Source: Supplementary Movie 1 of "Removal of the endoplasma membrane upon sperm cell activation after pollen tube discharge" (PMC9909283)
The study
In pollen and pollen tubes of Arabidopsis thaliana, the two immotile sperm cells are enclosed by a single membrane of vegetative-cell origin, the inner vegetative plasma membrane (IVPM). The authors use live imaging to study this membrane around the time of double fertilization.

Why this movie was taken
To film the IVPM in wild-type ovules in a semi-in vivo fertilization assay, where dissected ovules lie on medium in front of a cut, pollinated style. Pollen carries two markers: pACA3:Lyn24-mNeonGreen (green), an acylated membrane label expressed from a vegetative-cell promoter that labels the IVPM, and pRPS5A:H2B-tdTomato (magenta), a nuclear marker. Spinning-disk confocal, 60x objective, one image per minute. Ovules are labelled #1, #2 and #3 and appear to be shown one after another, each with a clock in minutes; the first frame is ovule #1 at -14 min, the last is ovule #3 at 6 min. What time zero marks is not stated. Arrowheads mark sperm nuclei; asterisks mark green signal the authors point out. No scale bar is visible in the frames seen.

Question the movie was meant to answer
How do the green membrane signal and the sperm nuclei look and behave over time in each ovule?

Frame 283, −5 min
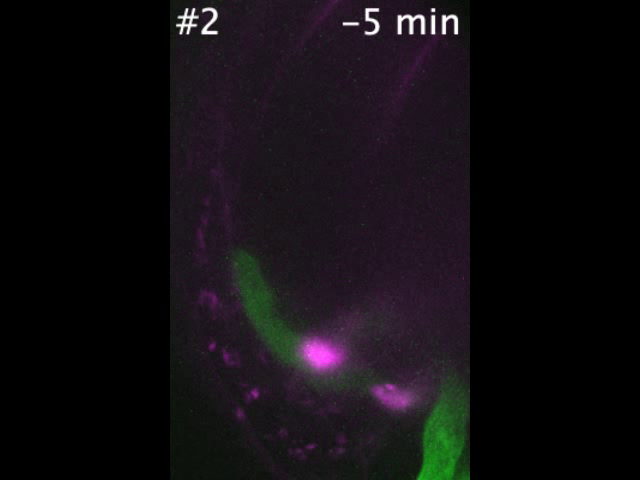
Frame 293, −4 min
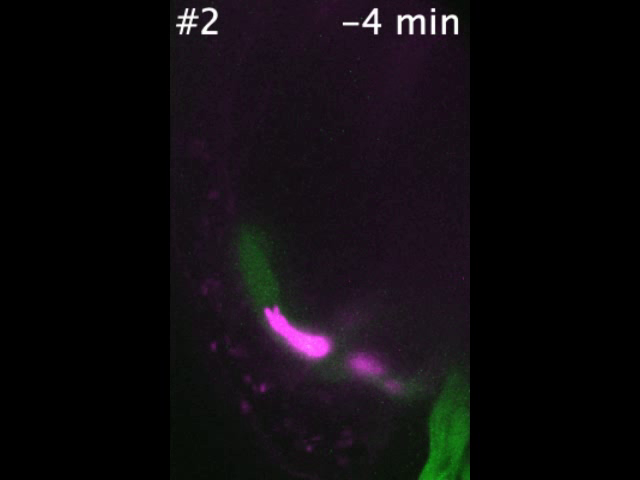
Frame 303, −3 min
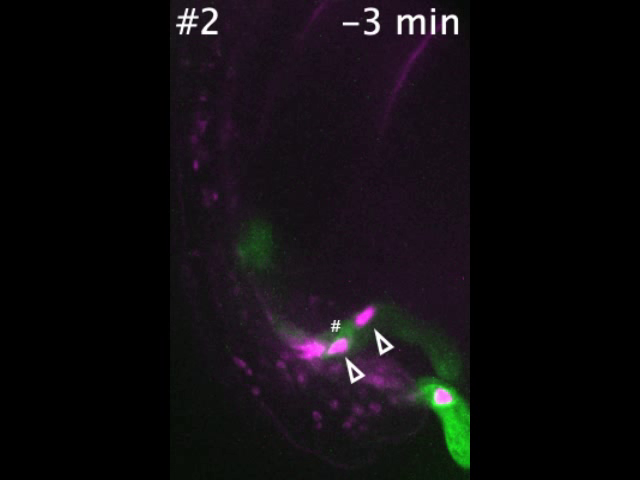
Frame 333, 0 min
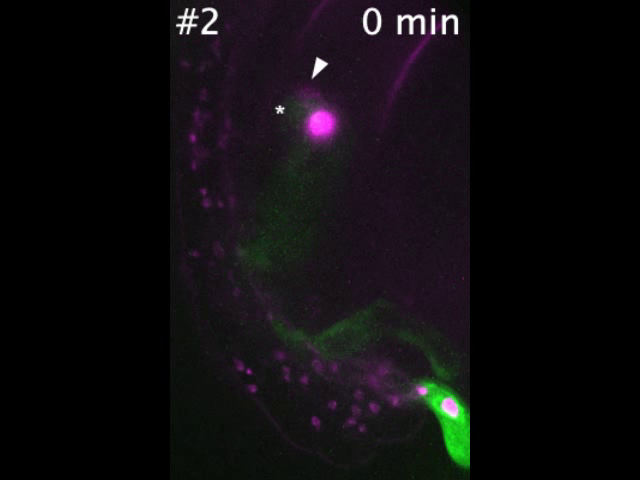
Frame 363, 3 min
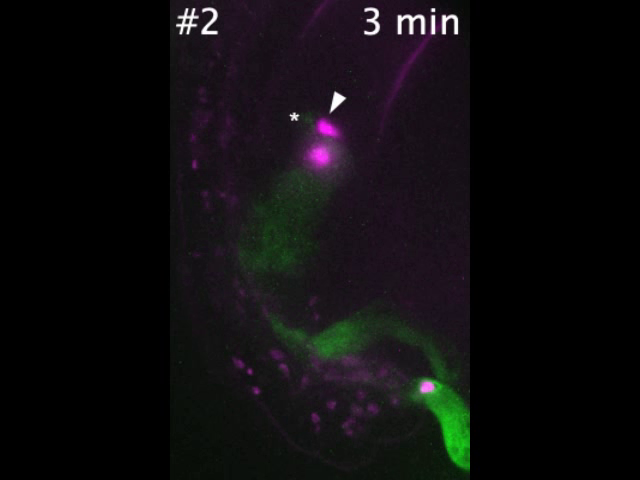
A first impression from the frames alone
The sperm seem to overtake the vegetative nucleus during discharge. Seen: in #2 the frayed, probably vegetative nucleus lies ahead of both arrowed sperm at -3 min. From 0 min the arrowed sperm body is the farthest in and the large round nucleus lies behind it. In #3 the vegetative nucleus also leads in the tube, but after the burst the arrowed sperm are level with the unarrowed body or slightly deeper. Inference: the male germ unit may tumble in the jet, or the large nucleus may be slowed while the smaller sperm go on, which would put the sperm foremost at the gametes. Nucleus identities rest on shape and the arrowheads.

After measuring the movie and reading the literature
Sperm end up ahead of the tube nucleus
In one of three filmed fertilizations, the large pollen-tube nucleus led the sperm inside the tube but lay behind one sperm in the first image after the tube burst and behind both once both could be seen; one image per minute cannot show how the order changed.

In a growing Arabidopsis pollen tube the vegetative nucleus normally leads and the two sperm follow on a tail; it was ahead in 96-100% of wild-type tubes (PMC8062503). Does that order survive the burst? The decisive tests, fast imaging of the jet with separate colours for sperm and vegetative nucleus, cannot be done with this movie, which has one image per minute.

A reversal is seen in one of three ovules, #2. Three minutes before the burst a large frayed nucleus lies nearer the tube tip than the trailing sperm, and at -1 min its dim streak is about 60 px ahead of the one sperm in view. In the first image after discharge an out-of-focus sperm nucleus is 20 px deeper than a large round body, and the lead is 25-27 px over the next seven minutes. The second sperm, visible only from 4 min, is 26-36 px deeper. The round body is about four times the segmentable sperm at 6-7 min, though only about 1.5 times at 3 min with a stricter threshold. With two bodies arrowed as sperm and the neighbouring tube keeping its nucleus, the round one is the vegetative nucleus by elimination. Drift is under one pixel.

The other ovules do not repeat it. In #3 the bodies are level at discharge; the first sperm's 4-6 px lead becomes a similar lag at 5-6 min if the 0 min axis is kept. The second sperm clearly leads only later, when sperm nuclei are separating, and the unarrowed body is sperm-sized. In #1 the earlier order is out of view and one sperm later lies 12-25 px behind the pale nucleus.

Cause and mechanism are untested. Sperm arrive in about nine seconds (cited), so tumbling, a slowed vegetative nucleus and movement after release all fit. The simplest account for #2 is that the vegetative nucleus stays with the discharged cytoplasm while the sperm settle beyond it. One in vitro grain in the paper's Fig. 1D and Supplementary Fig. 1A looks alike.

The paper displays these positions without comment in the text read. Nine searches found no count of nuclear order across discharge. Classical microscopy, from general knowledge and not opened here, leaves the vegetative nucleus remnant in the dead synergid and the sperm at the gametes, so the end state is expected. What remains new is one wild-type ovule with the order reversed within the sampling gap: a weak lead, not a result.

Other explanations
The first three rivals are mechanisms, given that the order changed in #2; the last two are ways the change could be false. 
1. Movement after release rather than in the jet (about 45%). For: sperm reach the egg in 8.8 +/- 5.5 s (Hamamura 2011 as cited), so the 0 min image may be post-arrival; in #3 sperm 2's lead grows after 3 min. Against: in #2 one sperm leads already at 0 min and the lead changes little afterwards (20 to 27 px). 
2. Tumbling of the linked unit (about 30%). For: sideways offsets of 20+ px in #2 at 0 min and in #3. Against: no intermediate image. 
3. Braking of the large VN (about 25%). For: the larger body is nearer the tube in #2. Against: no speed is measurable; #3's bodies are level. 
4. Projection or focus artefact (about 20% in #2, 50% in #3). For: focus differs between time points and the 0 min sperm is out of focus; #3's sign depends on the axis. Against in #2: same order at 8 time points. 
5. Mistaken identity (about 5-10% in #2, 25% in #3). For: #3's unarrowed body (237-301 px) is as small as a sperm (222-275 px). Against: authors' arrowheads; size in #2.

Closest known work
Nearest opened: PMC8062503. Same: wild-type VN ahead of sperm in the tube (96-100%), same nuclear marker; sperm ahead in 93-96% of wit1/2 tubes that carry the unit. Differs: no order after discharge in the passages read. What is left as new: one wild-type ovule in which the order is reversed at the first image after discharge. 
PMC9909283 (source, opened): same movie and matching in vitro picture in Fig. 1D/S1A; order not discussed. 
PMC9729840 (opened): VN ahead; in wit mutants sperm pull the VN; no post-discharge order found. 
PMC7529407 (opened): VN precedes sperm; reversed in wit12/wifi, with burst defects. 
PMC7835324 (opened): sperm after discharge with a sperm-nucleus marker; VN not addressed in the passages read. 
PMC11828830, PMC4160995, PMC4367165, PMC11211427, PMC4282720, PMC4765795, PMC4221737 (opened by keyword): no statement on VN-sperm order after discharge in what was returned. 
From general knowledge, not opened: classical electron microscopy places VN remnants (X-bodies) in the degenerated synergid and sperm at the egg-central cell junction, so the end state is expected. Hamamura 2011 not opened; PMC4143946 and PMC1539238 are outside the collection.

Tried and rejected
Drift as the cause in #2: rejected, under 1 px. Second tube's nucleus as the round body in #2: rejected, it stays in its tube. Size as an identity test in #3: failed, unarrowed body is sperm-sized. Green as an identity test: not decisive, because in-tube sperm in #3 are as green as or greener than the VN. Matching bodies by total magenta: not used, saturated (maxima 250-254). #3 as a repeat: rejected, level at discharge and its small sperm-1 lead changes sign with the axis. #1 as a repeat: rejected, before-order not in view and its second sperm lies behind.

